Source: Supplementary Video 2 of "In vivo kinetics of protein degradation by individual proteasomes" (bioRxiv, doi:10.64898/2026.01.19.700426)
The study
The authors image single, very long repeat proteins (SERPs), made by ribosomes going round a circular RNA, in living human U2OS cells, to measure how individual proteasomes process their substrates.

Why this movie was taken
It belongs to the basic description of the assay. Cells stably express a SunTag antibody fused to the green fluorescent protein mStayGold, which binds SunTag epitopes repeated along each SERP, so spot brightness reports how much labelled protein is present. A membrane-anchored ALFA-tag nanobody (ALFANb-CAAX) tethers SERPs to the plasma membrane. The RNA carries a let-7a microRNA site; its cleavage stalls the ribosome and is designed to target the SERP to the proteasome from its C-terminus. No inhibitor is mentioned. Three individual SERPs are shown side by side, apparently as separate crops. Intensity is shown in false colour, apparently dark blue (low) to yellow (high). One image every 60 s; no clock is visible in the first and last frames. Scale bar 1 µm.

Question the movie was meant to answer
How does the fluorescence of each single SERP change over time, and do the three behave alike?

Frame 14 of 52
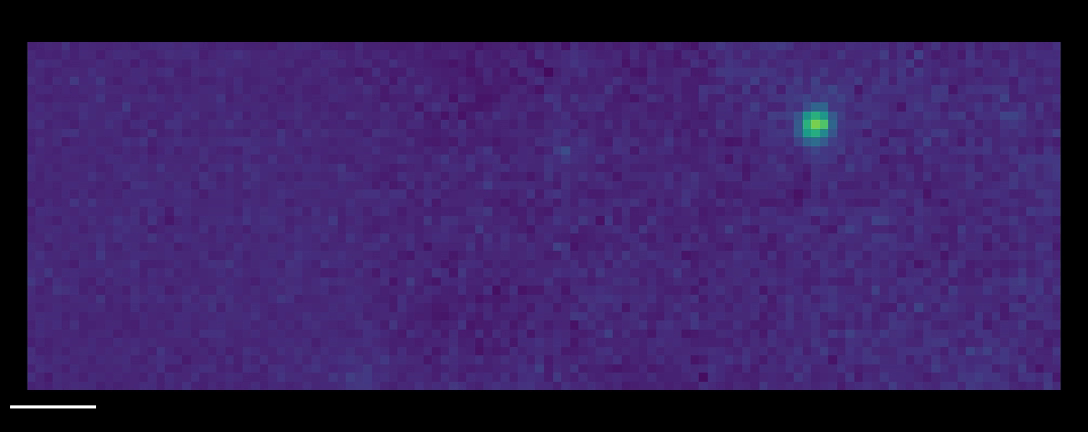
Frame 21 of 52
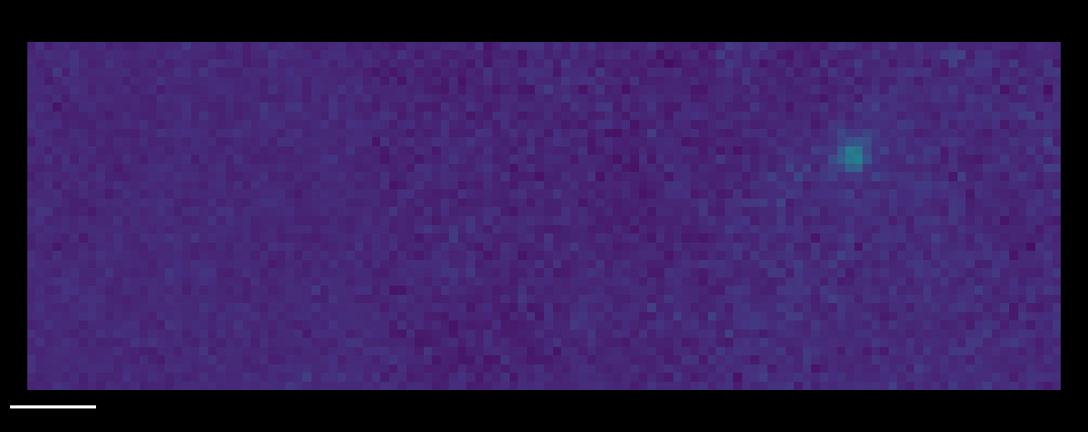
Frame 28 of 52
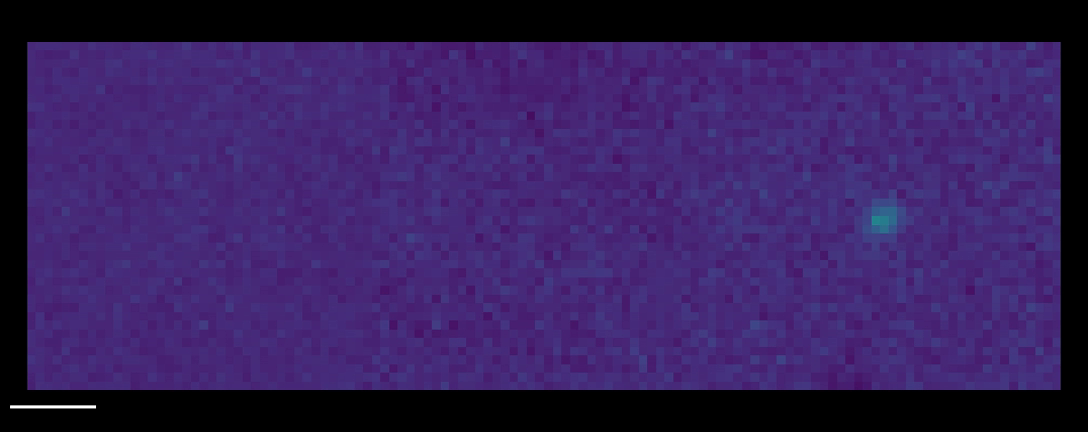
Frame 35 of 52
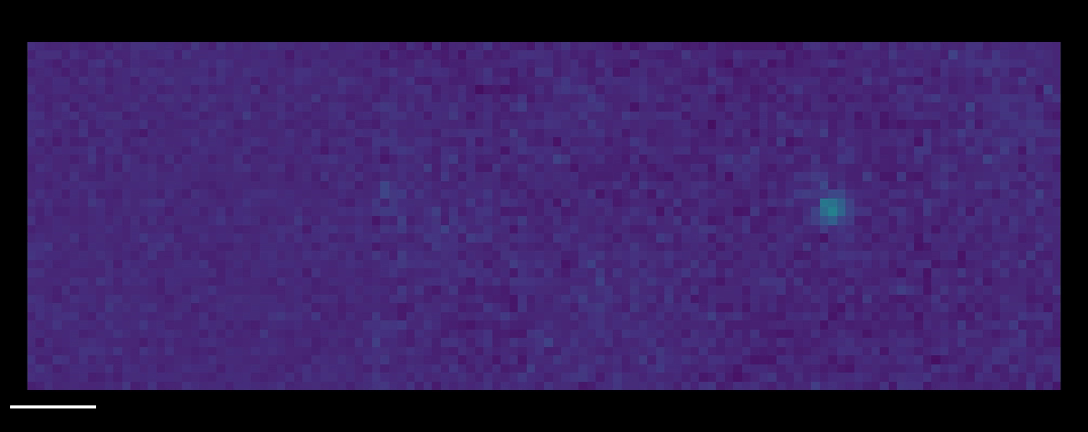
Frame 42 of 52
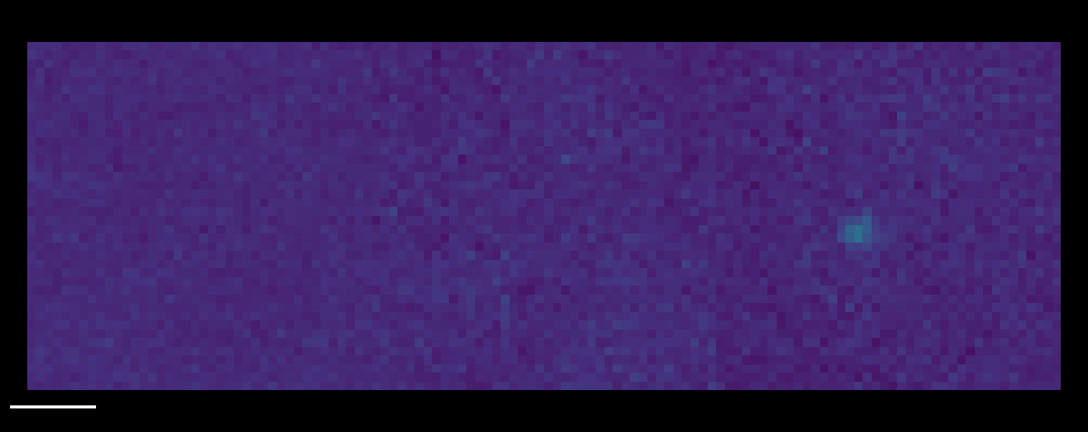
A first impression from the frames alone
Degradation stops abruptly partway and leaves a stable, partly consumed chain. Once unclipped, the third SERP loses signal at about the pace of the other two, down to roughly a fifth of its early level by frames 16-17. It then holds that level for about 35 minutes. The other two chains went from a similar level to background in about three minutes, so this is a sharp switch from fast threading to none, not slow threading. Known proteasome behaviour offers two explanations: release of the substrate, or a jam at a folded or bound obstacle. A spot that held two SERPs, only one of them targeted, would give the same trace. The frames cannot separate these.

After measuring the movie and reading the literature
One protein chain is left only partly degraded
In one of three single protein chains in this movie (and one of six counted in two movies) degradation stops over about three minutes with roughly a sixth of the signal left, which is the event the authors chose the movie to show.

The first reader saw the third of three single repeat proteins lose signal quickly, stop, and keep a remnant for about 35 minutes. The remnant is real, in 1 of 3 chains here and 0 of 3 in Video 1, made with the same construct. The sharpness claimed for the stop is not shown.

What does not fit comes first. If the stop were a clean break, a broken line should beat an exponential by about 25 AIC units; it beats it by 2.6 or 5.6. A pure exponential should lose by about as much and is excluded more firmly. The ends of five complete decays score 35-50, on a shorter window. So the stop takes about three minutes, frames 15-18. Earlier the trace is also untidy: at bright, partly clipped levels this chain loses signal more slowly than the others and rises once, between frames 5 and 6. The plateau drifts down by 12-13% in 34 minutes, and the panel backgrounds do not settle whether that is bleaching.

What fits: at unclipped levels the chain loses 333 units per minute, and the other five lose 304-342. From frame 18 it holds at 796 against 97 in emptied panels, at most 13-17% of its starting signal. The remnant is unsaturated, keeps its width, and moves as before. One repeated frame is harmless.

The best explanation is that a proteasome aborted partway. Only the chain is labelled, so release and jamming cannot be told apart, and no test available here could do so. A second untargeted chain in the spot would look similar. About 95% of these circular RNAs carry one ribosome, but clipping prevents a brightness test of this spot. An internal cut leaving a stable piece is shown for another construct and is close to absent in this one.

This is published by the authors. They cite this movie for decay "abruptly halted" and then a plateau, "indicative of proteasome stalling or substrate release". They plot such traces, find that the plateaus rarely rise, and measure how often aborts occur across substrates, directions and p97 inhibition. Released remnants are also known from purified yeast proteasome (PMC6787058). Two cautions remain, both resting on one event: the legend's "dissociated" is stronger than the text and the pixels, and "abruptly" is looser than a clean break for this chain. The finding is ordinary and already explained by its makers.

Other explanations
1. Two chains in one spot, one not degraded (about 8%). For: same trace; about 5% of socRNAs carry two ribosomes, and about 15% of SERPs are not degraded. Against: about 95% carry one ribosome. Starting brightness cannot test it: frame 1 is clipped, and a small second chain adds little.
2. Gradual slowing (about 5%). For: last drops 121, 301, 117 and the weak break. Against: a pure exponential almost never gives the observed score.
3. Internal cut leaving a stable fragment (about 1%). Supplementary Fig. 5e shows this for dTAG, but Fig. 5m puts it near zero in this C-to-N assay.
4. Display, focus or tracking artefact (about 1%). Against: plateau unsaturated, mobile, far above the floor.
5. Photobleaching as the fast loss: rejected, because the loss stops while imaging continues. It may explain the 12% drift: Fig. 5j controls lose about a tenth in an hour, read by eye. Against that, panel 3 background falls but panels 1 and 2 rise slightly, so the drift's cause is unknown.

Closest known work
The source preprint (read in parts) reports this same event in this same movie; nothing is left as new. Nearest other paper opened: PMC6787058 (passages), where purified yeast proteasome either degrades a DHFR fragment or irreversibly releases it. Same: incomplete processing with a released remnant. Differs: bulk, in vitro, folded-domain obstacle, no single-chain trace in cells. PMC13186983 and PMC9788759 (not opened): in vitro single-molecule FRET of proteasome processing.

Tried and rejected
Aperture against clipping-masked fit (agree after frame 12). Broken line against exponential with simulations: neither clean. Knee resampling in a check discarded as faulty: noise was redrawn at every evaluation, giving a zero-width interval. Start-brightness doublet test: uninformative. Perfect flatness: rejected. Bleaching check by panel background: inconclusive. A real dim spot appears in panel 1 at frames 39-41 (peak 23-36 against an empty-panel 95th percentile of 12); 1 case, cause untested. The frame 49 signal there is broad and at the panel edge. Three literature searches on the topic plus one on the assay found no other match.

